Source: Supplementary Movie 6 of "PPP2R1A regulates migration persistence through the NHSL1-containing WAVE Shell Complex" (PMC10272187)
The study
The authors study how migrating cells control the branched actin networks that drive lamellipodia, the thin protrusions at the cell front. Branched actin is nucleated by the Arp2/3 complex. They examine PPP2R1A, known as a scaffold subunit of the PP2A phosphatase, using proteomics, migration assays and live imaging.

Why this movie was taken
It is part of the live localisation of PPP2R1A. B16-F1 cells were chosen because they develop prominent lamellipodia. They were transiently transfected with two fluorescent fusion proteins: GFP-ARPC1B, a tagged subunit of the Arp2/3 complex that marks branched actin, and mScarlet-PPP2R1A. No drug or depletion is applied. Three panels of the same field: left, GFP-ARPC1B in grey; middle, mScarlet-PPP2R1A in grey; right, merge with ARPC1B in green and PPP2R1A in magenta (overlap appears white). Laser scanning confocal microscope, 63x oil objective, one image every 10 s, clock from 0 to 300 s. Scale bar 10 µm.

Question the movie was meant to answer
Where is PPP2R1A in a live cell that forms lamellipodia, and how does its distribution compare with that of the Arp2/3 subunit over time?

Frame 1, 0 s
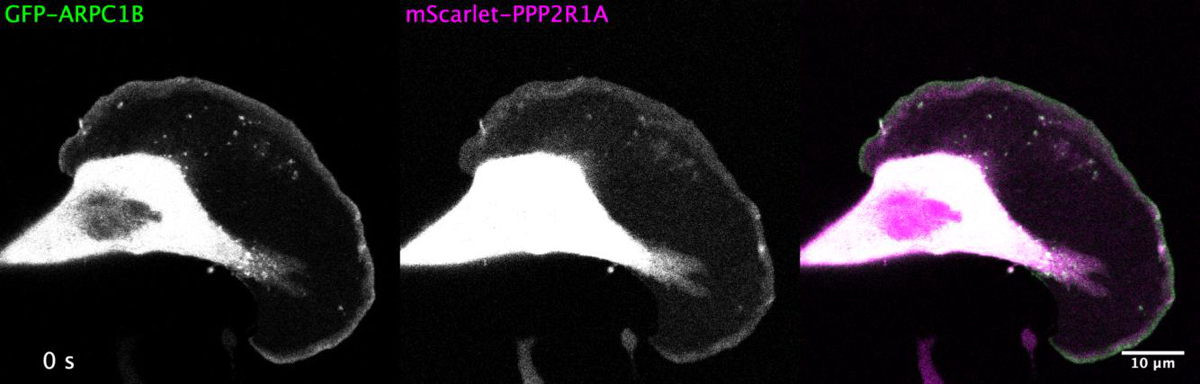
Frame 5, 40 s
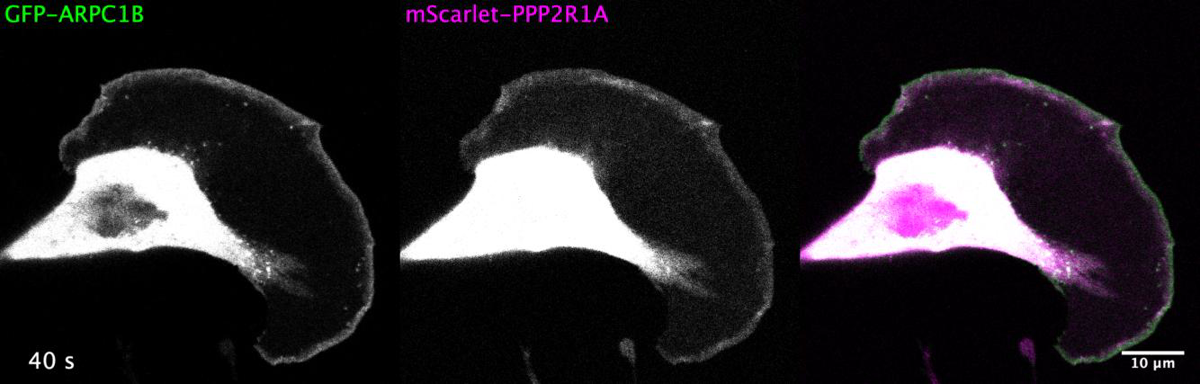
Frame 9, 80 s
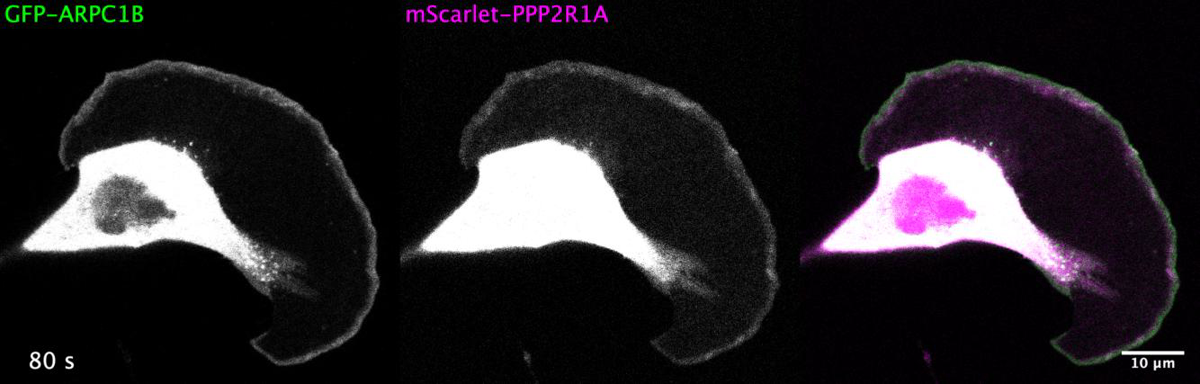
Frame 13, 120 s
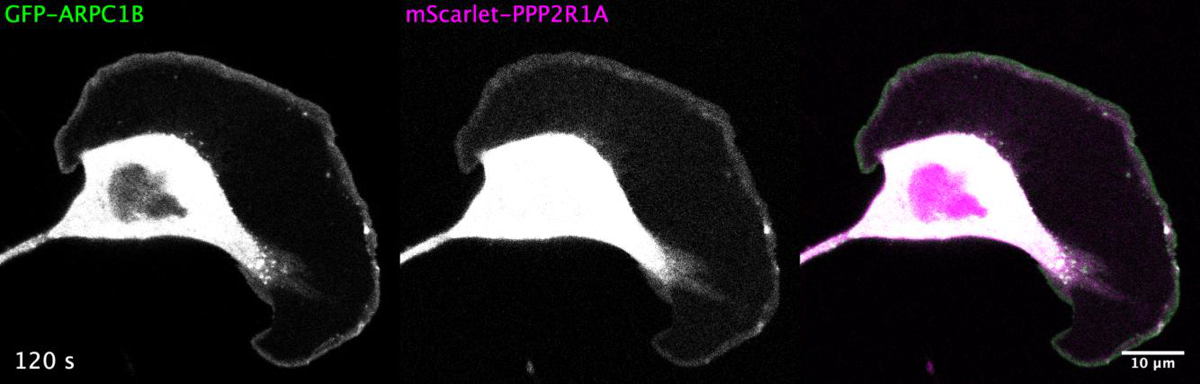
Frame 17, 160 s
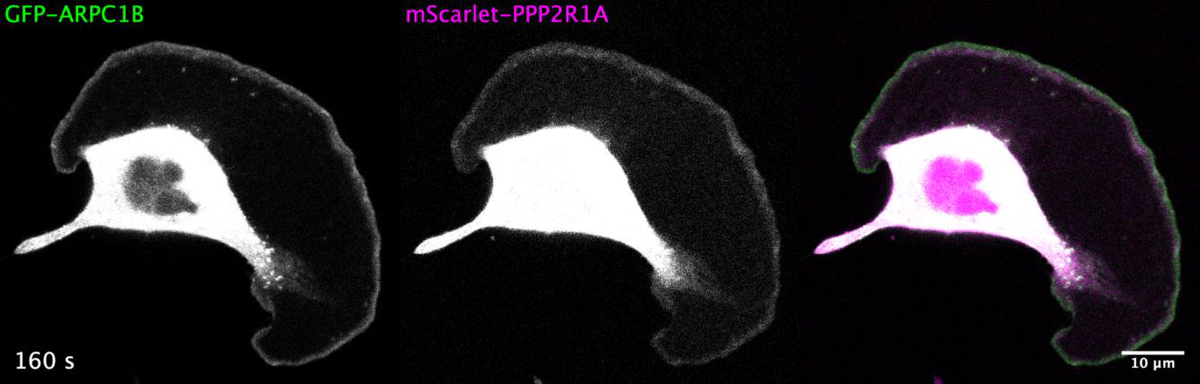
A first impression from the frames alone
PPP2R1A forms a broader edge band than ARPC1B, set slightly rearward, which moves with the front. In the frames ARPC1B makes a crisp rim. PPP2R1A makes a lower-contrast band that reaches farther back, so the merge shows an outer ARPC1B-rich fringe. The fringe appears on edges facing different ways (left flank, upper arc, right flank), so a simple lateral shift between channels cannot explain it. A regulator acting only where Arp2/3 is activated would be expected in a thin line at the membrane tip. A band as broad as the network or broader would instead suggest that PPP2R1A spans ageing branched actin, or is only weakly enriched on top of a diffuse pool. Lamellipodial thickness and different signal-to-noise in the two channels could both widen the band, so this is not proof of recruitment.

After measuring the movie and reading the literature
PP2A scaffold fills a wider edge band
At the advancing front of the one cell filmed here, the PP2A scaffold protein PPP2R1A fills a slightly wider band that peaks a few tenths of a micrometre behind the branched-actin marker, as the source paper itself plots and describes.

What cannot be shown comes first. No soluble volume marker, F-actin marker or exact tag swap was imaged, so whether PPP2R1A binds the network is untested. The movie shows where the protein is, in one cell.

The described pattern is real. Profiles taken normal to the edge put the PPP2R1A peak behind the ARPC1B peak in 152 of 153 sector-frames, by a median 0.24-0.40 µm, with an inner boundary 0.27-0.51 µm deeper, on edges facing left, up and right. On the upper arc the bands measure 1.26 µm (ARPC1B) and 1.76 µm (PPP2R1A). Both advance about 7.4 µm in 300 s.

Optical explanations are too small for the peak offset. Puncta seen in both channels coincide on average, and they exclude the magnification difference that would be needed. Scan delay is not supported. Blur alone, or a flat soluble pool alone, fits poorly in all five sectors. A small cross-term in registration, up to roughly 0.06 µm, does make the 0.08 µm difference at the outer edge insecure.

Some measurements narrow the claim. On slow edges the PPP2R1A band is not wider. In Movie 8 PPP2R1A peaks behind NHSL1, but the two bands are about equally wide. In Movie 5 it is both behind and wider, 1.67 against 0.62 µm. GFP-PPP2R1A alone forms a band in Movie 7. So the rearward peak repeats in 2 of 2 two-colour movies opened, and extra width in 1 of 2, against NHSL1 rather than ARPC1B.

The likely biology, inferred, is weak and brief association of PPP2R1A through the depth of the network over a soluble pool, while Arp2/3 enters at the tip and thins out rearward. The paper's FRAP, with half-recovery near a second and the same at tip and width, argues against rearward flow of PPP2R1A but would also suit a nearly free protein. In another study of these cells lamellipodia are described as very thin, and cytoplasmic mScarlet did not explain the NHSL1 edge signal; that control is missing here.

None of this is new. The text says ARPC1B declines steeply whereas PPP2R1A does not. Fig. 4c shows this cell with its kymograph, and Fig. 4d plots the rearward peak and broader fall. Fig. 10 states it in its caption, and a reviewer had raised the mismatch with the Arp2/3 gradient. The supplementary figures, by their legends, do not add to it. A hint that the band widens with edge speed rests on one cell and is not claimed.

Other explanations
1. Soluble pool plus local thickness. A flat pool is rejected as above, but a thickness bump 1-2 µm behind the edge is untested. PMC8478917 states that B16-F1 lamellipodia are very thin and that subtracting cytoplasmic mScarlet does not remove the NHSL1 edge signal; this was not done for PPP2R1A. About 17%.
2. Channel misregistration or scan delay. A uniform shift, a magnification difference and an edge-speed effect are all too small. A cross-term up to roughly 0.06 µm may explain most of the 0.08 µm outer difference, not the 0.24-0.51 µm peak and inner differences. About 3%.
3. Wider red point spread or noise. Blur alone leaves 20-30% residual in all five sectors at its best width. Adding a 0.16-0.20 µm rearward shift cuts it to 5-11%. So blur alone fails; some blur cannot be excluded. About 4%.
4. Display scaling. ARPC1B background is clipped to 0; this exaggerates its contrast but cannot move its peak. About 1%.

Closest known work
Nearest: PMC10272187 (source; opened): same proteins, same cell, same broader and rearward band, plotted in Fig. 4c,d. Left as extra: per-sector numbers and the artefact tests; no new biology.
PMC8478917 (opened at passages): NHSL1 at the very edge of B16-F1 lamellipodia with a cytoplasmic mScarlet subtraction; same cell type and the missing volume control, but not PPP2R1A; my search of it for PP2A and PPP2R1A returned no passage on them.
PMC2654150 (opened at passages): AIP1 associates evenly with the F-actin network throughout lamellipodia; same kind of pattern, other protein and cell line.
PMC7202059 (search listing only, not opened): PP2A and actin regulators in fly dendrite pruning.

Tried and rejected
Uniform channel shift and magnification difference: too small. Scan delay: no edge-speed effect of useful size. Flat soluble step plus ARPC1B shape and blur alone: poor fits in five of five sectors. Rear cell-body edge as a fiducial: not usable because the channels differ in brightness. Inner offset against speed: rho 0.41 per ray but 0.03 after binning and excluding ruffles, so not claimed. My Movie 7 FRAP trace was not used for rates because ROI lines and the moving edge cross the strip.

